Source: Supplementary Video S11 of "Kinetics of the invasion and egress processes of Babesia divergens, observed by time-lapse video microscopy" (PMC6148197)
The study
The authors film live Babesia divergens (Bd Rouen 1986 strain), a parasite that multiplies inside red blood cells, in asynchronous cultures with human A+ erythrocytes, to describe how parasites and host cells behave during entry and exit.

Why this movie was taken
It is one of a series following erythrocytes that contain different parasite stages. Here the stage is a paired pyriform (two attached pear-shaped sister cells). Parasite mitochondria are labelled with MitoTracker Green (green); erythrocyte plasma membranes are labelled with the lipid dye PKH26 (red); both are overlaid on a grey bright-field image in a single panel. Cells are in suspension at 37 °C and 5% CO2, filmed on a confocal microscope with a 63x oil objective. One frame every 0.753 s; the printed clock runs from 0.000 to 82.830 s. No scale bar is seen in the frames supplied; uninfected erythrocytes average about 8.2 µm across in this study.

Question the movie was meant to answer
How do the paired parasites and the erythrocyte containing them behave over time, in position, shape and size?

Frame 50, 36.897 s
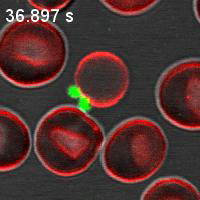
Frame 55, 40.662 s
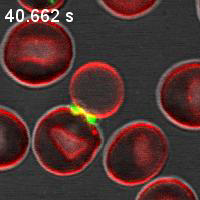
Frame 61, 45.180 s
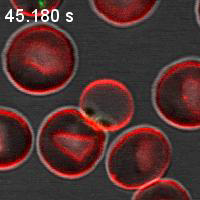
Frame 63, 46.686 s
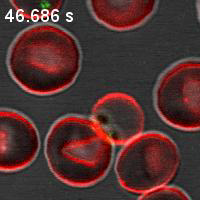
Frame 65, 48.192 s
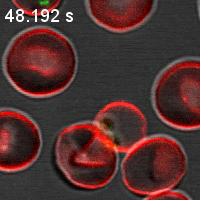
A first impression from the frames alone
Only the erythrocyte contacted by the parasites at length folds and turns edge-on, without visible invasion. Seen: contact begins near 36.9 s, the cell folds strongly at 46.7-48.2 s and turns edge-on by about 53.5 s, while other intact erythrocytes stay roughly face-on. The second erythrocyte, pressed mainly by the ghost, shows only a modest dimple change, so ghost contact alone need not cause this. A sister also lies close to that second cell at 67-71 s without a strong response. Inference: this may be a failed invasion attempt by a still-paired parasite, or rotation about a sticky contact driven by drift.

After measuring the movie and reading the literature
Escaped paired parasites beside a tipping red cell
In one movie, a red cell touched by two still-joined Babesia parasites and their old host cell buckled and tipped onto its side with no visible entry, much as the paper already describes for single parasites that drag and flip red cells.

The tests that would name a cause, such as blocking motility or using beads or parasite-free ghosts, cannot be run on these movies. What follows is one event in one cell.

A Babesia divergens pair leaves its red cell at about 13 s and stays attached to the shrunken ghost. At about 36.9 s it meets an uninfected neighbour, which some 16 s later has buckled and tipped onto its side. The neighbour was round until frame 58 (axis ratio 0.953 +/- 0.015); by frame 72 the ratio is 0.64 and the width has fallen from about 8.3 to 5.0 um, while a control cell stays at 0.97-0.99.

Several findings weaken the first reading. The neighbour carried a triangular fold and rim notch from frame 1, so part of the fold is an old feature swinging round. In frames 60-66 the ghost overlaps the neighbour and the pair is out of focus, so pair and ghost cannot be separated. A sister later lies close to a second cell without strong effect.

Bulk drift is excluded: the target and second cell each moved about 4 um during the event, controls 1 um or less.

The other movies give the context. Single merozoites fold or tip red cells in 2 of 5 movies opened: at least four cells in S1 by eye, and one in S7, whose ratio falls from 0.96 to 0.66 in two frames and returns to 0.92. Not every touch does this: in S12 a merozoite touches a cell that does not tip. No other free pair, in 0 of 5 movies, tips a cell. In S3 a cell touched by a ghost for about 50 s keeps a ratio of 0.95-0.98, but the contact is static and that ghost still holds a parasite.

The likeliest account is mechanical: a motile pair with its ghost pushes a soft, already folded disc. Motility, adhesion and the share due to the ghost are inferred. Failed invasion has no specific mark here: no pit holding a parasite, no membrane sleeve as in Fig. 2.

The source paper already reports that free merozoites "dragged, flipped and rotated many erythrocytes", often without entry (S1 legend). It does not describe this neighbour, and says external pairs move slowly and do not invade. Only the joined state of the parasites is left as new, as a single case.

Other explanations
(a) Failed invasion attempt by one sister, about 15%. For: buckling on contact resembles the start of Fig. 2. Against: no pit holding a parasite, no red membrane round one, and the pair stays with the ghost. It was not tested and overlaps with pushing.
(b) Passive collision with ghost and second cell, the pair as passenger, about 15-20%. For: ghost overlap at frames 60-66, both cells shoved together, old fold. Against: S3 neighbour stays at 0.95-0.98 during about 50 s of ghost contact, but this is one static contact, and the ghost still held a parasite, so it is not a clean control.
(c) Bulk drift or focus change alone, under 2%: controls move 1 um or less and stay at 0.97-0.99.
(d) Invasion outside the focal plane, under 3%: both green spots are outside at frames 92-101.

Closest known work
Nearest: PMC6148197 (source, opened). Same: single free merozoites fold, drag and flip red cells without entering. What differs, and all that is left as new: one case in which the parasites are a still-joined pair attached to a ghost.
PMC12872469 (opened, passages): B. divergens strongly deforms the new cell for about 6 s before entry; motility is needed for egress. No tipping by pairs in the passages read.
PMC4344246 (opened, passages): P. falciparum non-invading merozoites mostly deform weakly or not at all; cytochalasin D cuts deformation. Different parasite, single merozoites.
PMC3323635 (opened, passages): B. bovis merozoites glide.
PMC7565898 (opened, passages): intracellular development of pairs.
PMC3117698 and PMC5333951: found by search, not opened.

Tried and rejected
First watershed failed, replaced in a check (reliable for the target at frames 1-58 and 67 to about 80; ragged later). Ring tracker kept for left, right, second and target, rejected for the ghost after frame 58. Aspect-ratio counting over the whole S1 field rejected: crowding and image edges give 23 of 63 objects below 0.75 even at frame 1, so S1 is by eye only. Bulk drift tested and rejected. S10: a cell at the lower left shows a dent near merozoites at 60 s, not measured, no flip. Four literature searches found no matching pair event; weak evidence of absence.

